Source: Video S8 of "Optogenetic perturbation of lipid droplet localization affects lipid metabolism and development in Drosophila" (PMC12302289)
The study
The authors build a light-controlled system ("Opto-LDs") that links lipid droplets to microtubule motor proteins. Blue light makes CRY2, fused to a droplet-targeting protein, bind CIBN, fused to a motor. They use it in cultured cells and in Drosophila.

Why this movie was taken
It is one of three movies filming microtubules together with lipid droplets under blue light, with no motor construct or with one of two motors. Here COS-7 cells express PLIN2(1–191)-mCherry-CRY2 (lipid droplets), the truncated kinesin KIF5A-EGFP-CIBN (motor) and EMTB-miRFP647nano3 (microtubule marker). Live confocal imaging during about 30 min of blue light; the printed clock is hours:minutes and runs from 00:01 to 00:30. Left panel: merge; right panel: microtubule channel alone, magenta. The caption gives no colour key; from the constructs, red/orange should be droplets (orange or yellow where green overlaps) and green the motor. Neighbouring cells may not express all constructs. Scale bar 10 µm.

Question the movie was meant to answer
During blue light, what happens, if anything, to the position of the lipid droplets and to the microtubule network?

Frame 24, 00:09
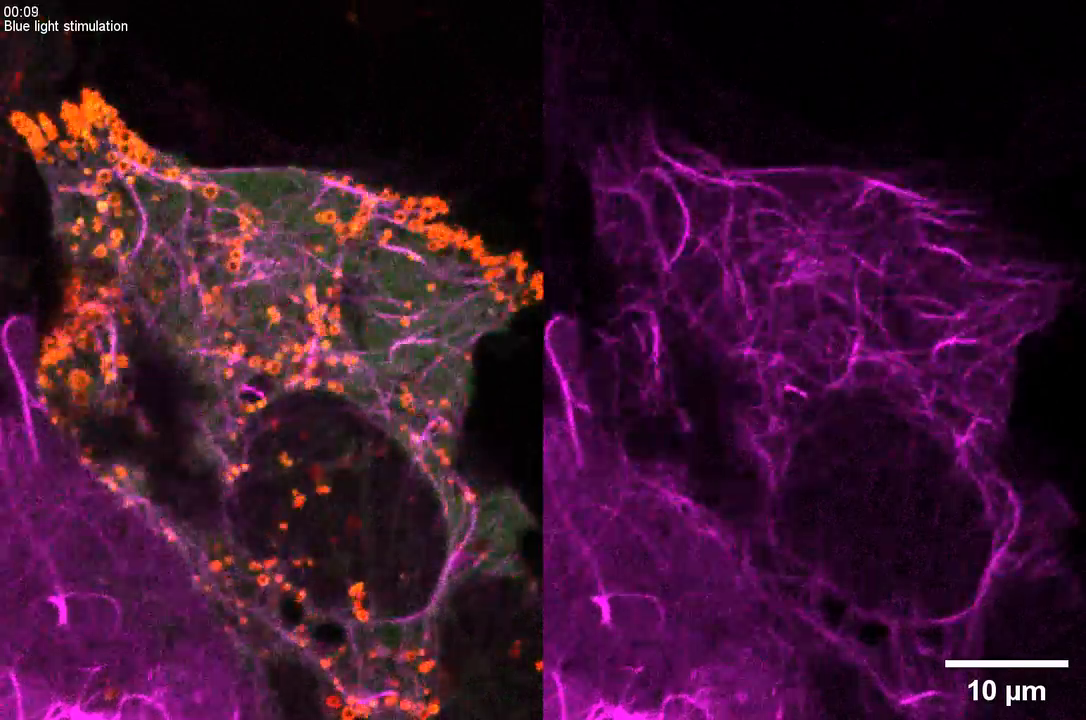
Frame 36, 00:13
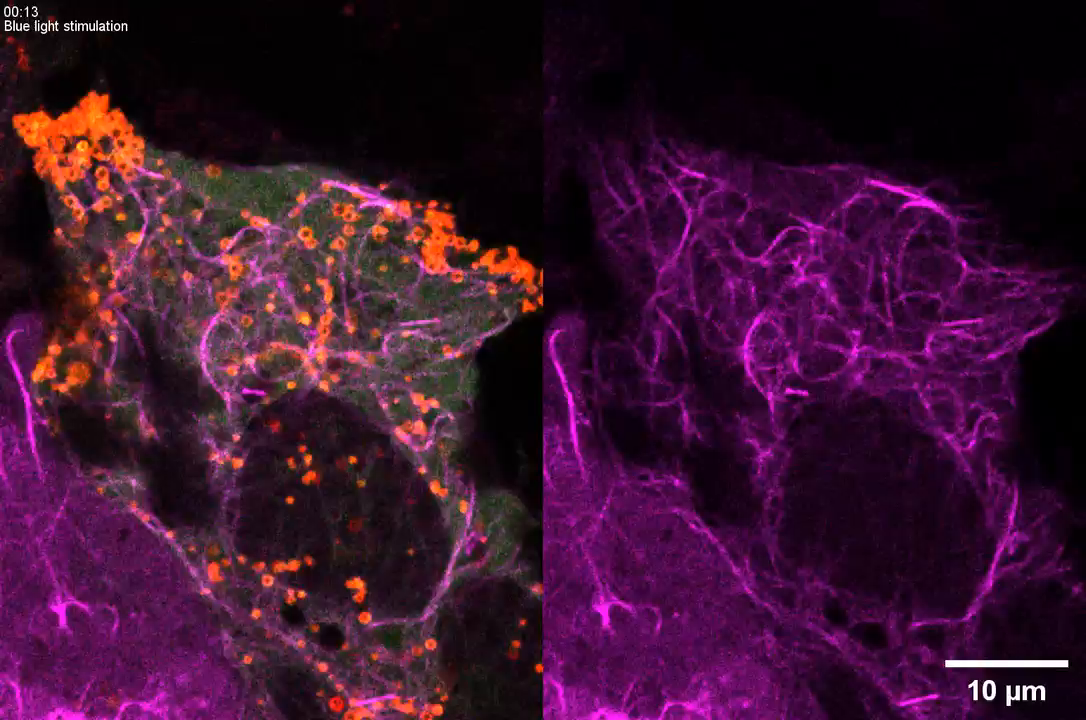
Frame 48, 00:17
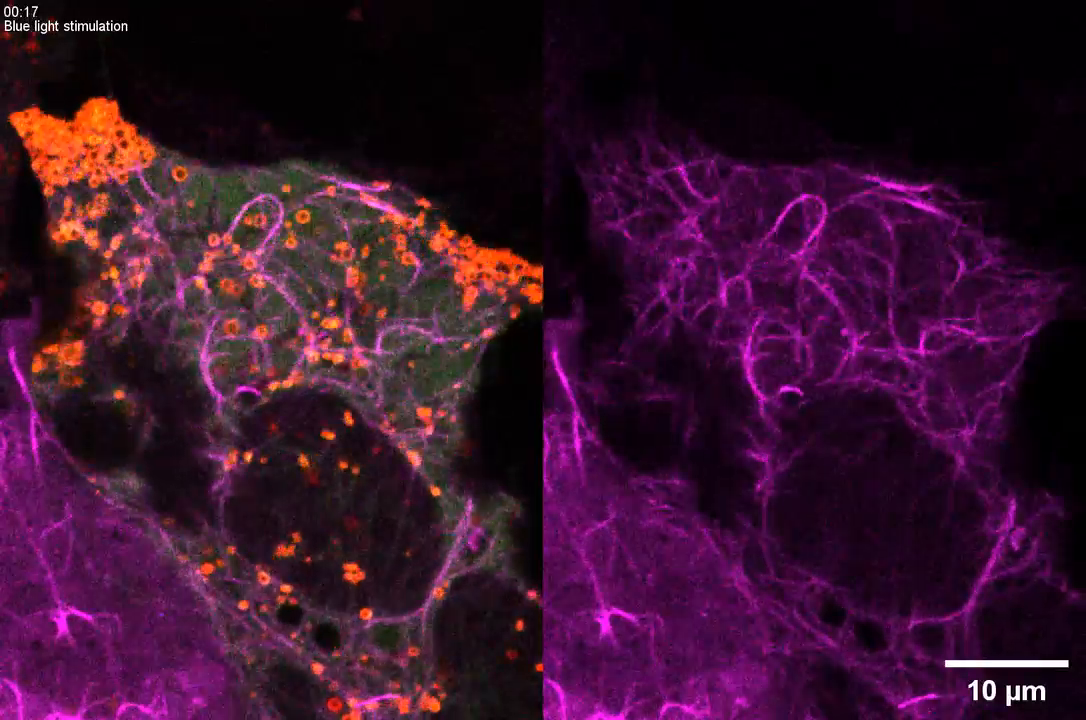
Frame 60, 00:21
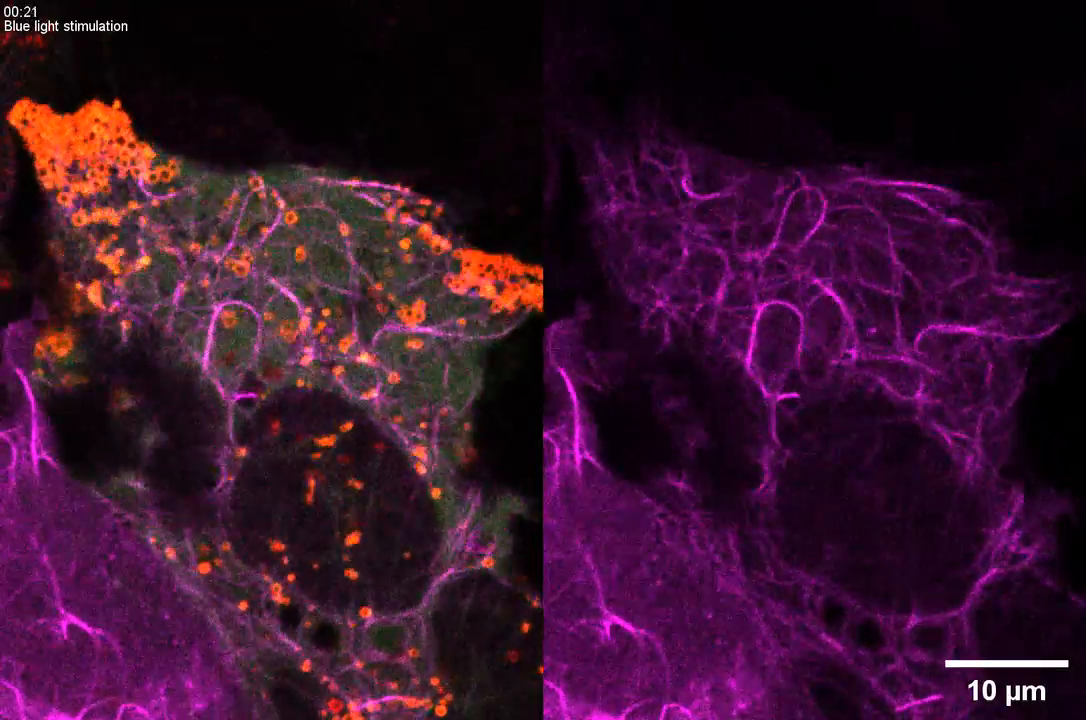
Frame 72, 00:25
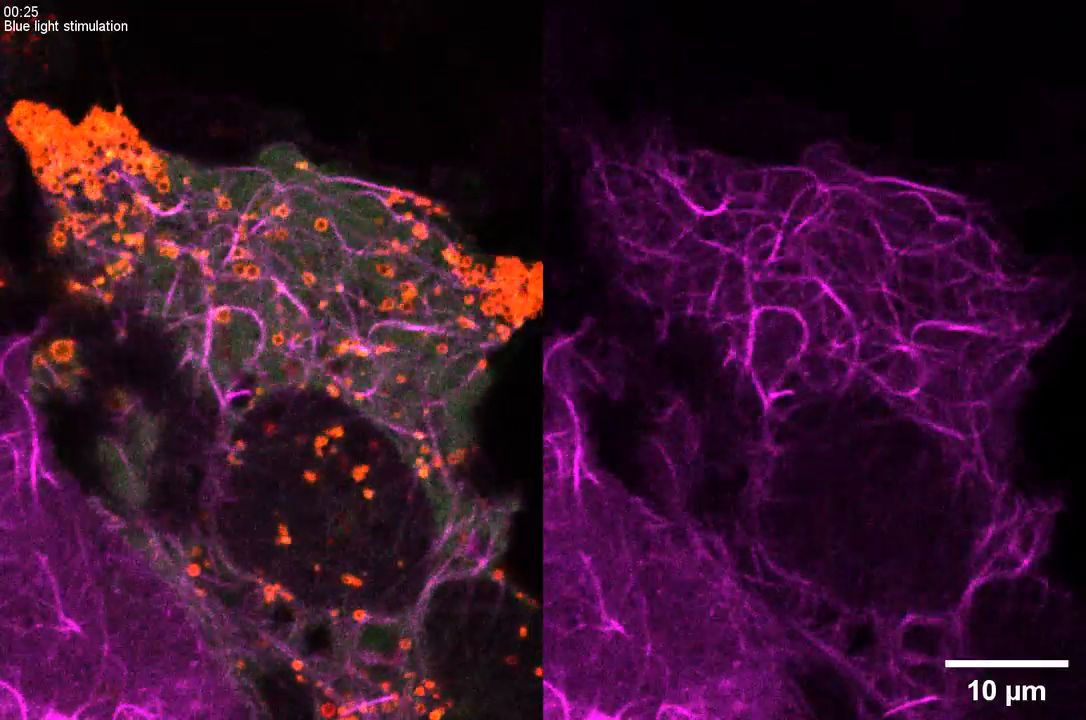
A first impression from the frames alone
A microtubule bundle peels off the nucleus and curls tightly where almost no droplets are seen. Frames: until about 00:11 a bright EMTB bundle follows the nuclear outline. From about 00:13 it straightens away from the nucleus, and its outer end rolls into a small curl inside a KIF5A-containing bump, clearest at 00:16-00:20, before fraying into strands. Few or no in-focus droplets lie at the curl, whereas the hairpin and arch have droplets beside them. Inference: if no droplet is attached, droplet pulling cannot explain this bend. Free truncated KIF5A crosslinking and sliding microtubules, or a tip blocked by the cell edge, becomes more likely. It is a local internal test of the ambiguity the notes leave open, droplet-bound versus free motor. The earlier notes record the hook and fraying but not the lack of droplets.

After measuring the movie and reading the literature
Straightening microtubule bundle beside a small microtubule tangle
In one cell a bowed bundle of microtubules beside the nucleus loses its upper connection and straightens, but the "tight curl" is a small tangle next to it rather than its rolled-up end, and although bright lipid droplets are far from it for about five minutes, this single spot cannot show what bends microtubules.

The tests that would settle the cause (z-stacks, raw channels, bleach marks, KIF5A without droplet coupling, a dark control) cannot be run here, and two tests that could be run went partly against my own reading. Everything below is 1 event in 1 cell.

The first reader saw a microtubule bundle peel off the nucleus and roll its end into a tight curl where few droplets lay, and argued that free kinesin, not droplet pulling, becomes more likely. A shape change is there. The bundle is bowed outward by 00:05-00:07; its bow falls from 1.3 to about 0.4 um by 00:12, while its upper end becomes a free blunt tip. That is straightening, not bending. Whether it is elastic relaxation after release is inferred.

The curl is not the rolled end. From f33 to f54 the blunt tip and a separate compact clump are visible together, with a thin branch arching round the clump. A similar clump is present from the first frame, but it is not separately detected at f18-f27, so I cannot show that it is the same object.

On droplets the first reader is partly right. At 5 of 9 time points (f42-f54) the nearest bright droplet is 3.2-5.4 um away, farther than for 87-96% of the cytoplasm. At the other 4 it is 1.2-2.0 um, ordinary for this cell; a dim red spot lies within 1.7 um throughout; and droplets touch the upper bundle during the straightening. A bright droplet then travels 6.6 um up the bundle, and an EMTB strand appears between it and the clump, but it ends no closer than chance. So neither droplet pulling nor its absence is shown, and in one plane droplets above or below remain possible.

Free motor has no positive evidence: KIF5A-EGFP in the bump never exceeds the cell body, and loops form in a bright cell of Video S9, which has no KIF5A. With pixel size matched, the KIF5A cell's network changes fast (correlation 0.14 at 15 min, against 0.40 in the no-motor cell), which sits badly with the caption's "largely unaltered". But the BICDN cell (0.24) and the S8 neighbour (0.26) are close to it, so this is not specific to KIF5A.

All four main figures were opened and none shows the event; Figs S2E and S3A were not supplied. Bends that relax on release of a pin are known (PMC4790857), and truncated active kinesin-1 is known to go with curled, broken microtubules (PMC13345139). This is an ordinary, ambiguous case that cannot separate droplet-bound from free motor.

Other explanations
1. Droplet-bound KIF5A acts on this bundle or tangle. For: droplets touch the upper bundle (f27-f39), 1 droplet runs 6.6 um up it and an EMTB strand appears. Against: no bright droplet within 3 um of the clump at f42-f54, and at f57-f60 the droplet (1.7-2.0 um) is no closer than chance (median 1.4 um). About 30% as contributor.
2. Free truncated KIF5A crosslinks, slides or damages microtubules. For: 5 time points unusually poor in bright droplets; active kinesin-1 is known to curl and break microtubules. Against: no KIF5A-EGFP enrichment; loops without KIF5A in S9; scale-matched network change in the KIF5A cell (correlation 0.59 at 2 min, 0.14 at 15 min) is close to the S9 BICDN cell (0.66 at 1.5, 0.24 at 15.3) and the S8 neighbour (0.76, 0.26); only the S7 cell (0.94, 0.40) and S9 bright neighbour (0.88, 0.37) are clearly steadier. One cell per condition, compression differs. About 20% as contributor.
3. Tip blocked by the cell edge. For: bump narrows. Against: tip stays blunt and straight. About 10%.
4. Focus or projection. For: single plane, clump not found at f18-f27. Against: smooth change over several time points. About 25%.
5. Tangles from EMTB overexpression. For: S9 bright neighbour. Untested. About 25% as contributor.

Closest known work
Nearest: PMC4790857 (passages opened): in LLC-PK1 cells microtubules bend by motor-driven transport toward transient pinning points and relax when the pin releases. Same: bowed microtubules that relax. Differs: single microtubules, pins under 1 min, mainly dynein, no overexpressed motor or droplets.
PMC13345139 (passages opened): constitutively active KIF5C(1-560) in fixed RPE1 cells; microtubule curling and fragmentation, particularly at the periphery. Same: truncated kinesin-1, no engineered cargo. Differs: KIF5C, no light, no live bundle.
PMC10022682 (passages opened): review; kinesin-1-induced damage breaks microtubules in cells.
PMC9730755 and PMC13159159 (abstracts only): kinesin-1 bends bundles and buckles microtubules in vitro.
Left as new: only the setting (a bundle straightening in a light-driven droplet cell), with no cause shown.

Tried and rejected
Automatic clump tracking jumped to the bundle; replaced by hand-seeded centroids and an off-ridge search, which fails at f18-f27 and f57. Ridge tracing after f54 is unreliable (the 1.44 um at f57 is a jump). A first decorrelation script failed; the second was not matched for pixel size (0.082 v 0.1235 um) and is superseded by a check, which weakens the KIF5A-specific contrast. My earlier reading that the droplet captures the clump is withdrawn: its distance is at chance. My earlier statement that the clump is continuous from the first frame is withdrawn. Searches in checks gave no closer paper than those listed.

